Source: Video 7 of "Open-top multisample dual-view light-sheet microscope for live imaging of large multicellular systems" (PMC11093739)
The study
The authors built a light-sheet microscope that lights the sample from two sides and detects it from two opposing sides, with samples held in open-top chambers. They film several kinds of living multicellular samples with it over long periods.

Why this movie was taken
It is one of the example recordings, here of patient-derived human colon cancer organoids; no drug or other treatment is mentioned. Magenta is H2B-mNeon, a histone label marking the nuclei. Cyan is STAR-sTom-NLS, a nuclear-targeted red fluorescent reporter; the paper does not explain it, but STAR is generally known as a reporter of the stem cell factor ASCL2, brighter where that activity is higher. Overlap looks pale blue to white. Single panel; each frame is a maximum intensity projection, so nuclei at different depths are overlaid. The printed clock runs from 0 to 137 h, over 275 frames (about 30 min apart if evenly spaced). Scale bar 50 µm.

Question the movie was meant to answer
What happens over several days to the organoid's size and shape, to its individual nuclei, and to the level and location of the STAR signal?

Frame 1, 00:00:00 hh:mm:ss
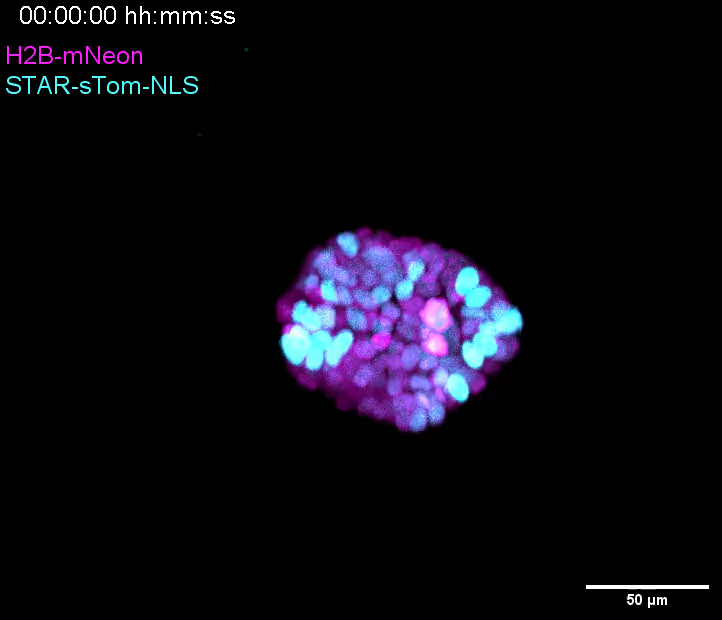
The organoid is a ball of human colon cancer epithelium grown from a patient's tumour. In such cultures the cells usually form a polarised wall around one or more lumens, growing by division and losing cells by death or shedding. H2B-mNeon, built into chromatin, lets each nucleus be followed through mitosis or death. STAR reports ASCL2 activity, and ASCL2 is a Wnt-responsive transcription factor that maintains intestinal stem cells, so the reporter marks stem-like cells. Tumours often keep a hierarchy in which these cells renew themselves and produce less stem-like progeny. The recording can test whether that hierarchy holds, spreads or fades as the organoid grows.

At the start the organoid is compact, about 100 by 80 µm, with many tightly packed nuclei. ASCL2 activity is already uneven: roughly a dozen nuclei are very STAR-bright, mostly grouped at the two opposite ends, while most others are dim or intermediate. Neighbours sharing high signal may be sisters that inherited it, or may share a local niche; one frame cannot decide. A few nuclei near the middle have unusually intense H2B, possibly condensed mitotic or dying chromatin, or simply higher expression of the label. Because depth is projected, no lumen can be confirmed.

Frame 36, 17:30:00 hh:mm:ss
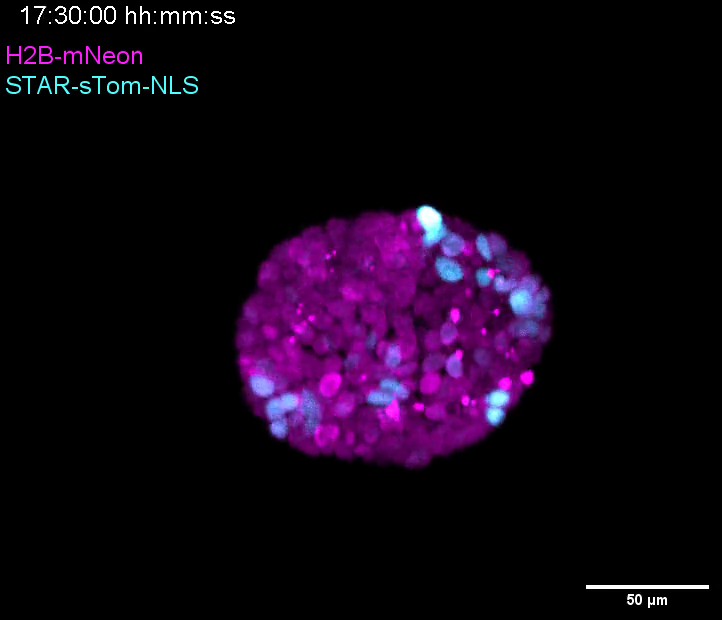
The organoid is growing while its stem-like compartment shrinks to a few patches. It expands from about 100 by 80 to 130 by 105 µm, and its indented outline rounds up between 9 and 11.5 h. Division contributes (one compact H2B bar at 3 h resembles a metaphase plate), but lumen swelling could too.

STAR fades first in the many intermediate nuclei, mostly by about 9 h, while the end clusters dim more slowly. ASCL2 activity has probably fallen, with existing reporter diluted by division or degraded; bleaching may add to this. It cannot explain the nucleus near the upper edge that brightens from about 6 h, and one peripheral nucleus stays near the top of the display range until 16 h. That nucleus then divides: at 16.5 h its STAR spreads out of the nucleus as its H2B condenses, and by 17.5 h two smaller nuclei share the reporter. Stem-like cells therefore still cycle.

Small, intense H2B bodies multiply from 11.5 h, probably condensed or fragmented chromatin from dying cells. The two large H2B-bright nuclei noted earlier persisted for at least 6 h, too long for ordinary mitosis, so high label expression or abnormal chromatin fits better.

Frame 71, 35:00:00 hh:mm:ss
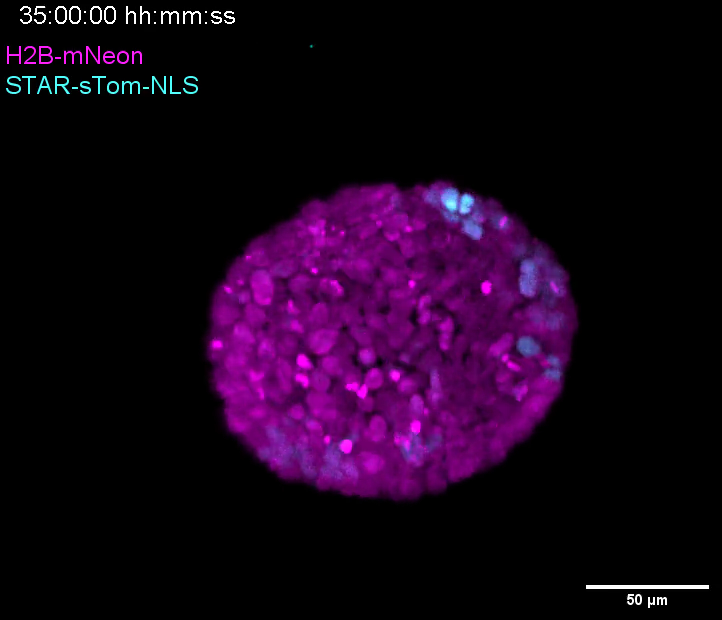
The organoid is still growing, from about 130 by 106 to 152 by 130 µm, while its stem-like compartment fades further. Division probably drives much of the growth: compact H2B bars appear at 26 to 32 h and are absent from the same places in neighbouring frames, as expected of metaphase plates. So not every intense body is a dying cell, though rounded clumps, such as the one at the lower edge at 20.5 to 23.5 h, still look like condensed, dying chromatin.

The brightest STAR nucleus divides. At 22 h its reporter spreads as its H2B condenses, and by 22.5 h two equally bright nuclei lie side by side. Both daughters inherit reporter, stay adjacent and dim only slowly. The peripheral pair also dims and moves apart after 26 h, and the lower patches become faint.

No nucleus clearly switches STAR on. Falling ASCL2 activity plus dilution of old reporter fits best, though bleaching or greater imaging depth could contribute. Once ASCL2 activity stops, STAR decay is set mainly by the lifetime of the fluorescent protein (PMC7757012), so the fade lags behind the loss of activity. The surviving signal keeps its positions, favouring inheritance or a local niche over random switching.

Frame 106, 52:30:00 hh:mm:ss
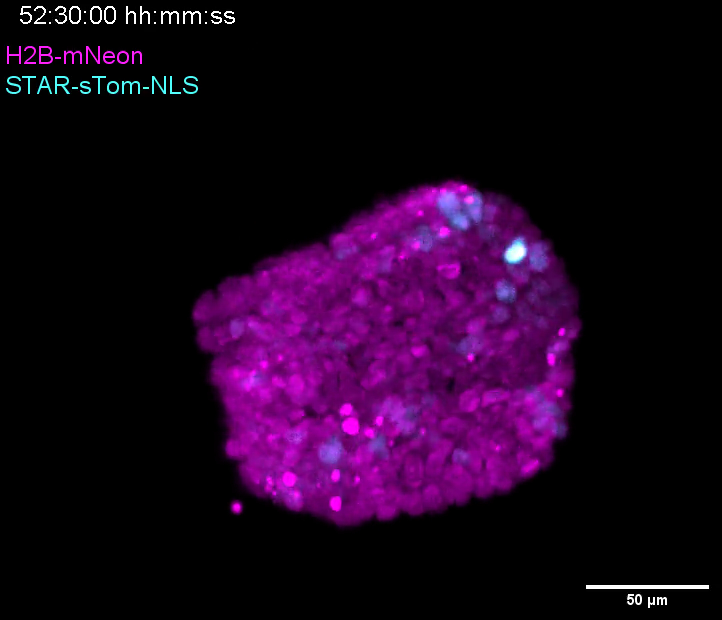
The organoid stops growing as a smooth ball and starts to change shape, while stem-like activity reappears in scattered cells. Its span rises only from about 152 by 130 to 160 by 142 µm, and its projected area levels off after about 42 h. One shoulder flattens from about 41 h, and the neighbouring corner becomes a blunt bud by 49.5 h. Uneven division, wall folding or local lumen collapse could cause this; STAR is faint at the bud, so strong ASCL2 activity does not mark it.

The old bright pair does not fade steadily. It keeps most of its STAR to about 40 h, and then its cells divide one after the other, near 41.5 and 45 h. Each time the reporter spreads out of the nucleus, H2B condenses, and dimmer daughters follow. Reporter dilution by division therefore explains much of the loss.

New STAR arises elsewhere: a lower nucleus brightens from about 46 h, peaks around 50 h, then dims, and one near the old pair brightens from 49 h and is by far the brightest at 52.5 h. Bleaching or dilution cannot produce such rises, so some cells probably raise ASCL2 activity anew, although movement to a better-imaged depth could contribute.

Division continues elsewhere too, with a brief plate-like H2B bar at 38 h. Rounded, intense bodies persist, and one lies outside the epithelium from 42 h, probably a shed dead cell, though its exit is not seen.

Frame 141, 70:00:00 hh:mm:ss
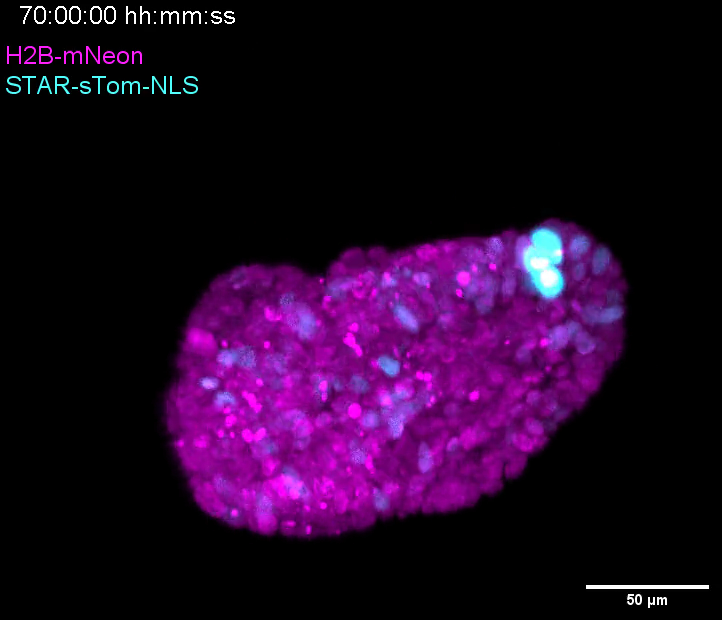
The organoid lengthens and becomes two-lobed while ASCL2 activity rises strongly in a few cells and weakly in many others. The change is fast: between about 53 and 57.5 h it stretches along its long axis while its narrowest width falls from about 131 to 108 µm. Its projected area dips by about 5 percent, so this step is reshaping, not growth. Its flanks move inward while its ends move apart, which fits folding or lumen loss, although tilting could add. Area growth resumes after about 60 h, and by 70 h it is about 199 µm long. A notch opens by 55.5 h and the blunt bud rounds into a lobe by 61 h.

The brightest STAR nucleus, far from the notch, stays intense throughout. A dim nucleus nearby rises steadily from 63 to 66 h while the first remains bright, so it switched on rather than being its daughter; a shared niche is possible. A third bright nucleus emerges from behind the first by 70 h, its origin hidden by overlap. A central nucleus goes from almost no STAR at 54 h to very bright by 58.5 h, then fades after 64 h, so high activity can be transient. Weak STAR in more nuclei supports renewed ASCL2 activity, though reorientation may expose some.

Division continues: two parallel H2B bars near the bright cluster at 68 h are an anaphase. Small H2B-bright fragments increase, especially in the bud-side half, probably from dying cells; one large round body persists for hours, too long for mitosis.

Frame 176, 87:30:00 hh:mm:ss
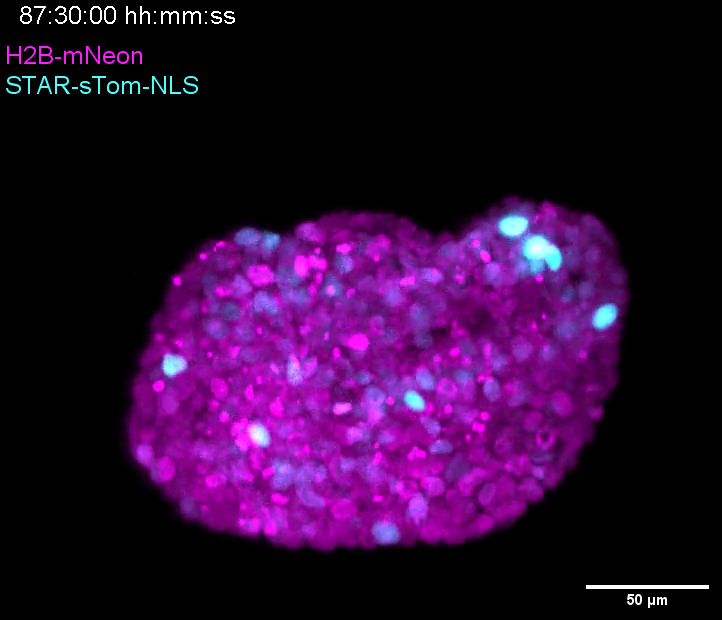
The organoid resumes broader growth and folds a new lobe around its most strongly ASCL2-active cells, while several distant cells also switch to high activity. Its span rises from about 189 by 131 to 207 by 146 µm, and its projected area by nearly a third. The first notch becomes shallow as a second opens beside the STAR-bright cluster by about 78 h and deepens to some 12 µm. Unlike the first bud, this lobe contains stem-like cells, but the frames cannot show that they drive the folding.

About three cluster nuclei stay bright throughout, and one separates from the others by 87.5 h. Four others, scattered along both ends and through the middle, brighten mainly after 81.5 h. Their wide spacing argues against one shared niche or recent inheritance, so separate cells probably raise ASCL2 activity; better optical access or nuclear compaction could exaggerate it. Two nuclei near the first notch brighten from 77 to 81 h, then dim by 85 to 87 h, again suggesting reversible activity.

Intense H2B clumps remain abundant, probably dying cells; some large ones persist for hours, too long for ordinary mitosis.

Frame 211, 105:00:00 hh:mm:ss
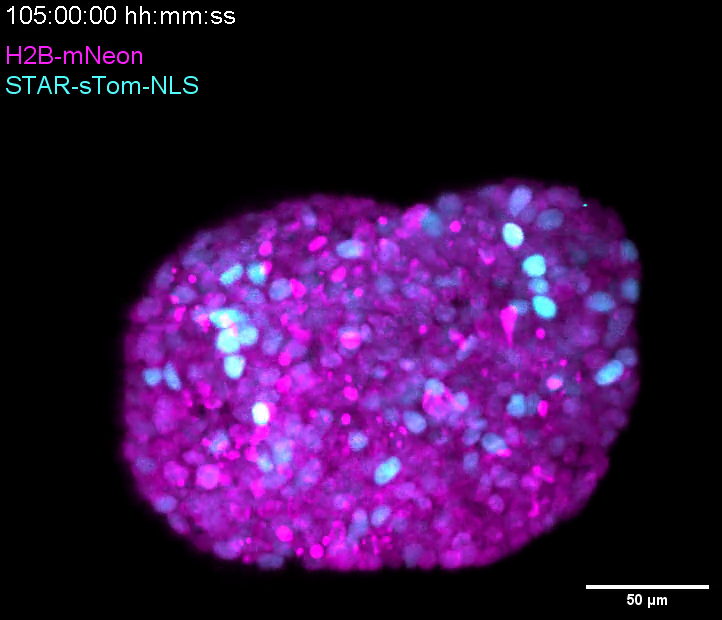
Stem-like cells multiply as their activity spreads: a second ASCL2-active cluster forms at the opposite end of the organoid while the first persists. One nucleus there becomes STAR-bright by 93.5 h and about five are bright by 105 h, by two routes. The first nucleus divides at 103 h, its reporter spreading as its H2B condenses, and leaves two flat bright daughters by 103.5 h. The three beneath are not its daughters: they are already separate and dimmer before that division, and one brightens gradually over about 10 h as it joins the group. So inheritance and new activation both build the cluster, and a shared niche could promote the activation.

Three other bright cells also divide: one at the far end at 97 h, one at the older lobe's edge at about 98.5 h, and a rod-shaped one near the new cluster at 99.5 to 100.5 h. Their daughters carry the reporter but mostly dim afterwards, as dilution predicts. In the older lobe, three bright nuclei spread into a row without losing signal. Many other nuclei also reach intermediate STAR levels.

The organoid grows from about 207 by 146 to 214 by 162 µm, mostly in width. The first notch fills in, but the one beside the older lobe is still about 8 µm deep. A teardrop-shaped, H2B-intense nucleus persists from 98 h, probably dying or squeezed by crowding rather than mitotic.

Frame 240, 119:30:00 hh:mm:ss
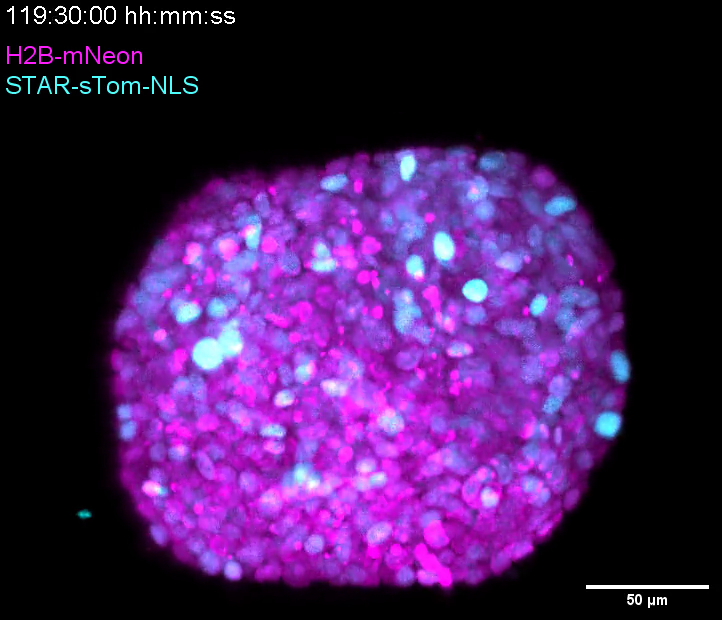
The organoid fills out into a nearly smooth ball and turns as it does so, while strong ASCL2 activity stays with a few cells. Its longer span stays near 215 µm, but the shorter one rises from about 162 to 185 µm, and the notch is gone by about 112 h. Nuclei sweep round the visible face in one coherent swirl, carrying the older lobe's bright cells and the teardrop nucleus some 30 to 40 µm toward the middle, so rotation accompanies the growth and helps to hide the lobe.

The newer end cluster narrows to two large, touching bright nuclei by 112 h. Its two recent sisters dim in place, one bright neighbour drifts away, and two others move together and brighten. High activity is therefore kept by some members of the cluster and lost by others.

Intermediate STAR rises gradually in many nuclei until about 112 h, fitting weak ASCL2 activity spreading. The further jump at 116 h is different: both STAR and H2B brighten within one half-hour, most in the lower half, so it is probably an imaging change and not a switch in the cells.

The H2B clump at the lower edge becomes obvious at that same moment, so dying cells may have been there earlier, too dim to see. The teardrop nucleus, now irregular, has lasted about 21 h, excluding ordinary mitosis.

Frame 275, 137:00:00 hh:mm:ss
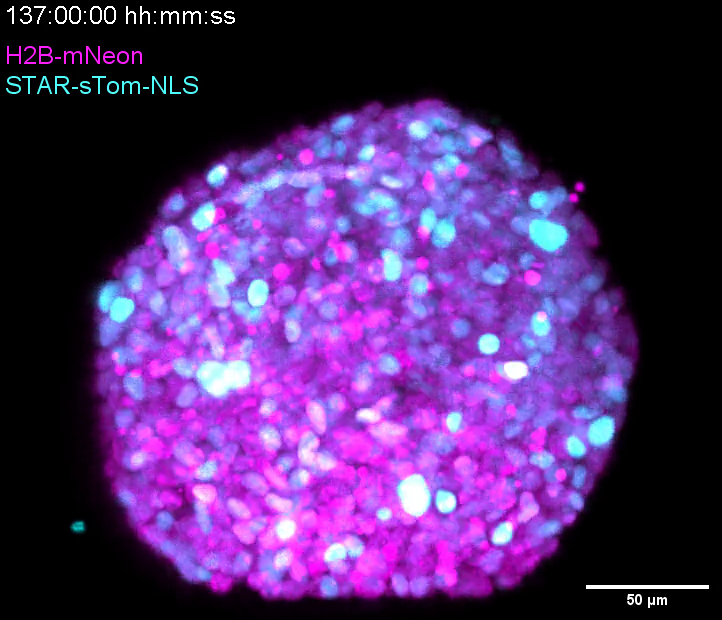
The organoid keeps growing as a rounded mass while strong ASCL2 activity arises at new sites, so the stem-like compartment is renewed rather than fixed. It expands from about 210 by 179 to 220 by 203 µm, mostly by doming outward beside the older lobe.

In the lower half, one nucleus is STAR-bright by 122.5 h and a tight cluster of two or three forms by 128 h; one very large bright nucleus or overlap remains at 137 h. Local activation, division or both could build it. A moderate nucleus at the opposite upper edge brightens and enlarges by 125.5 h. The end pair stays bright throughout, whereas the older lobe's cells dim after 131 h, so high activity lasts differently in different cells.

H2B-bright bodies lie outside the epithelium from 128 h, probably shed dead cells. Overall, early STAR loss gave way to patchy recovery as growth and death continued, consistent with a reversible stem-like state.

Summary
This patient-derived colon cancer organoid grows by cell division while losing cells to death, and its stem-like, ASCL2-active state is lost and regained. At 0 h it measures about 100 by 80 µm, with STAR-bright nuclei clustered at opposite ends. By 35 h it is a smooth ball of about 152 by 130 µm, and only a few dim STAR patches remain, probably because ASCL2 activity fell and division diluted old reporter. Projected growth then stalls from about 42 to 60 h, and between 53 and 57.5 h the ball narrows quickly and becomes two-lobed. From about 46 h single cells brighten again, and by 70 h one intense STAR cluster has formed. Separate cells switch on from about 81 h, and by 105 h a second cluster has formed at the opposite end, partly by division of a bright cell and partly by brightening of its neighbours. The lobes then fill out as the organoid rotates. At 137 h it measures about 225 by 207 µm, with many intermediate and scattered bright STAR nuclei. STAR-bright cells are seen dividing at 16.5, 22, 41.5, 45, 97 to 100 and 103 h. Condensed or fragmented bodies, some outside the epithelium, suggest continuing death and shedding.

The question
The movie answers partly. Size and shape are clear: the projected organoid roughly doubles in length and passes from compact ball (0 to 35 h) to two lobes (from about 56 h until the last notch closes near 112 h) to rounded mass (137 h). STAR location is fairly clear: end clusters at 0 h, near loss at 35 to 45 h, one cluster at 70 h, two plus scattered cells at 105 h, and broad, uneven signal at 137 h. Levels are less certain because overlaid depth, rotation and bleaching alter brightness, and both labels brighten together in one step at 116 h, probably an imaging change. Individual nuclei are answered in part: several divisions of STAR-bright cells and a few switch-on events can be followed for hours, but full lineages, total cell number and lumens cannot.

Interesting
First, strong STAR signal often occupies two to five neighbouring nuclei (0, 70 and 105 h), while other bright cells are isolated. Both routes to a cluster appear: daughters inherit reporter (22 and 103 h), and dim cells switch on beside bright ones (63 to 66 h and 94 to 104 h). I am confident of both, but not that a niche causes the second; three-dimensional tracking with a map of Wnt signalling would test it.

Second, STAR is nearly lost by 35 to 45 h and recovers as the organoid enlarges. Some of the loss coincides with divisions, and decay after ASCL2 activity stops is set mainly by the reporter protein (PMC7757012). Recovery could reflect plasticity or expansion of dim stem cells. In other work, organoids seeded by human Lgr5-negative colon cancer cells regained Lgr5-positive cells (PMC7118369). I am fairly sure that activity rises anew here, since single nuclei go from dim to bright within hours. Ablating STAR-bright cells, varying Wnt signalling, and controlling for medium age and light dose would test the cause.

Third, some STAR-bright nuclei at 137 h look much larger than their neighbours; one at the edge is about 16 by 12 µm, although its signal is saturated. One intense, teardrop-shaped H2B nucleus persists for about 30 h (98 to 128 h). They could be polyploid, arrested or dying, although overlapping nuclei could imitate some large ones. My confidence is low; segmenting the original stacks and measuring DNA content would decide.

